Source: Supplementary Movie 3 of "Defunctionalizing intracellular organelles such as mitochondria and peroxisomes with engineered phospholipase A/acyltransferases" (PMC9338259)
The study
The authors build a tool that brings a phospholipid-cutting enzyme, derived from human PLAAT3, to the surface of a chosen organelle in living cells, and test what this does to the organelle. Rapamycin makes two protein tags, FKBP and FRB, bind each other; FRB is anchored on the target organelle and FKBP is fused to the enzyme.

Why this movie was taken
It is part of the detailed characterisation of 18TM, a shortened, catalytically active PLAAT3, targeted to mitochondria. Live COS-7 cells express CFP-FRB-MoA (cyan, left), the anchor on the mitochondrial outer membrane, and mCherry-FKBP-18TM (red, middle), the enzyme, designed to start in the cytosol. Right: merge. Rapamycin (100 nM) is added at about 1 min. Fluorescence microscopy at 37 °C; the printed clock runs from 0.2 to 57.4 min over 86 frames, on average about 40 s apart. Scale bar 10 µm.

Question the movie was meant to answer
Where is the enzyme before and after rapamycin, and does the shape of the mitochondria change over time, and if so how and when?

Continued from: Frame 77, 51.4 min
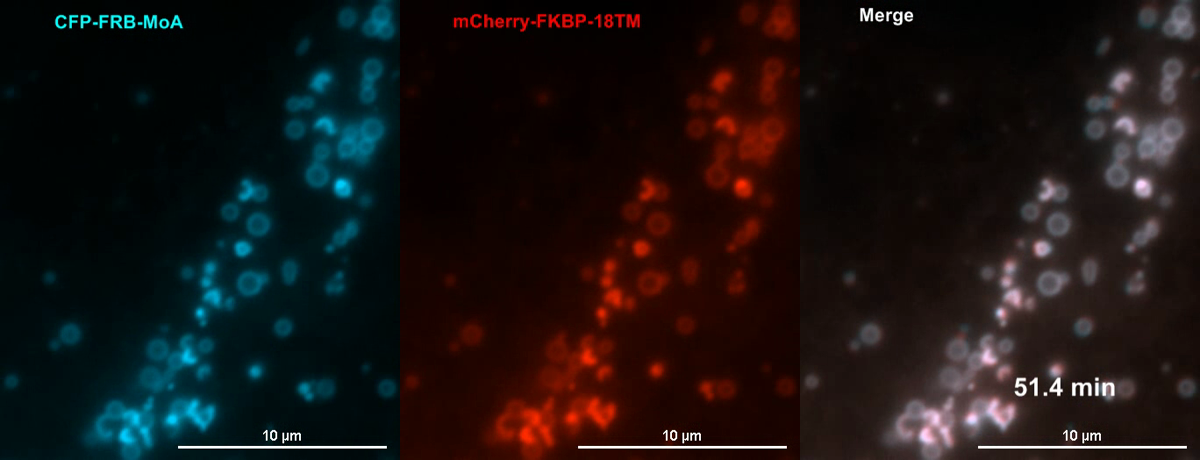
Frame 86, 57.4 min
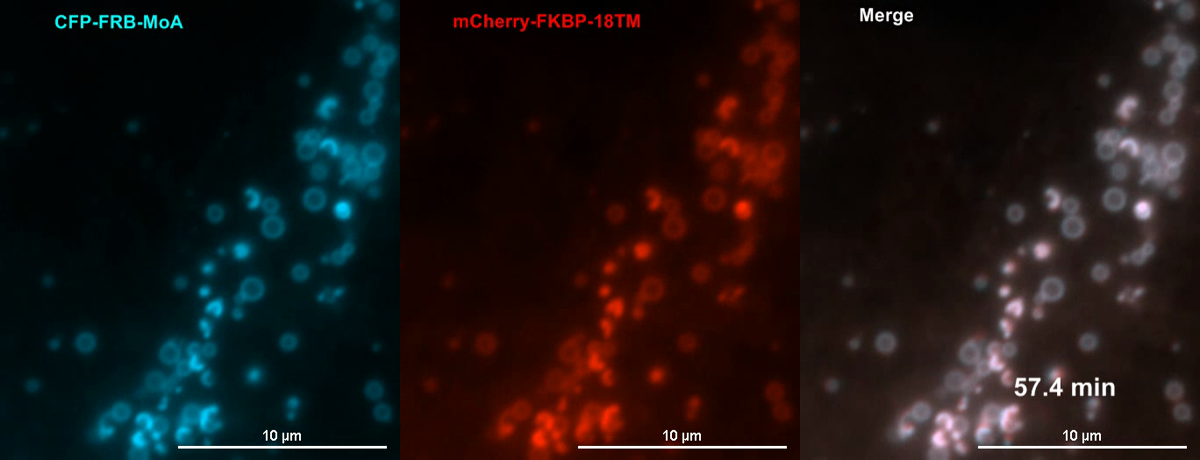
The mitochondria end the movie as separate spheres and compact bodies, still coated with mCherry-FKBP-18TM, and over these six minutes they only relax and rearrange. The oval fragment beside the bundle rounds into a ring again between about 53.4 and 55.4 min, as expected when membrane tension minimises the area around a closed compartment; its flattening was therefore reversible. The two-lobed crescent in the upper chain returns to an open C, so its kink was a reversible bend, as a flexible cup of outer membrane would allow.

Contacts stay loose. A compact cluster leaves its neighbouring sphere by 52.8 min, and that sphere then drifts beside another, both keeping separate outlines. The knobbly fragment nearby bends into a curved, tapering form, probably pulled by motors.

Overall, the enzyme moves from cytosol to mitochondria by about 4 min; pearling follows at once, widespread breakage from about 11 min, and stable fragments from about 22 min. This timing implicates recruitment. The lipase-dead enzyme of a companion movie reaches mitochondria without pearling them, so lipid cutting is the likely cause, although that control used the full-length protein.

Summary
Rapamycin pairs FKBP on the enzyme with FRB on the mitochondrial outer membrane, bringing a cytosolic phospholipid-cutting enzyme to its likely substrate. At 0.2 min the mitochondria are mostly smooth tubules, and mCherry-FKBP-18TM fills the cytosol and is excluded from them. By 4.1 min, about three minutes after the drug, the enzyme traces the tubules and the cytosol dims. By 4.8 min the tubules begin to pearl, and by 8.8 min many are strings of hollow beads on thin necks. A first strand parts by 5.4 min, most connections break from about 11 min, and isolated spheres are common by 14.8 min. From about 13 min some spheres condense into compact, anchor-rich remnants that keep most of their anchor signal, and several of these later open into crescents. By about 22 min the network is largely separate bodies. These drift and bend until 57.4 min, still coated with enzyme, and no network re-forms. Lysophospholipids and fatty acids probably alter membrane curvature and tension, but the movie shows neither the lipids nor the enzyme's activity.

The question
The movie answers the question clearly for this cell. The enzyme is cytosolic before rapamycin and still diffuse at 2.8 min (0.2 and 2.8 min frames), then mitochondrial from 4.1 min to the end. Mitochondrial shape does change: tubules at 4.1 min, first beading at 4.8 min, pearl strings at 8.8 min, widespread breakage from 11.4 min, and mostly separate spheres and compact bodies by 22.1 min, lasting to 57.4 min. A few rounded bodies predate the drug, but general pearling starts only after recruitment. The cause is not tested in this cell. In a companion movie, however, lipase-dead full-length PLAAT3 reaches mitochondria after rapamycin and leaves them tubular for about an hour, which argues against tethering, drug or light alone. An inactive 18TM filmed at this rate would be the closest control.

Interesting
First, fragments of one cell meet different fates: some spheres persist, while others abruptly condense and later become crescents. Three crescents can be followed back to hollow spheres, and a well-isolated one condenses to half its footprint without losing anchor signal. The outer membrane has therefore probably ruptured and gathered into a cap. In a companion movie with active 18TM, round matrix bodies separate from the anchor well before matrix protein spreads into the cytosol; in the one with lipase-dead 18TM they stay together. I am sure of the shape change and fairly confident of rupture, but this movie cannot show the inner membrane. Matrix, inner-membrane and anchor markers in one cell, with electron microscopy, would test it.

Second, pearling begins within about 40 s of visible recruitment, well before most breakage, yet a few tubules stay smooth for minutes despite their enzyme coat. Local tension, lipid composition or microtubule attachment may set the threshold. The delay is clear; its cause is a guess. Microtubule depolymerisation, Drp1 loss and calcium imaging would separate the possibilities.

Third, spheres touch and part without lasting union, although two linked beads seemed to merge near 17 min. Fusion may be impaired while membranes remain deformable. Confidence is low, because outer-membrane outlines cannot show content mixing. Photoactivatable matrix GFP, plus recovery after releasing the enzyme, would test this.

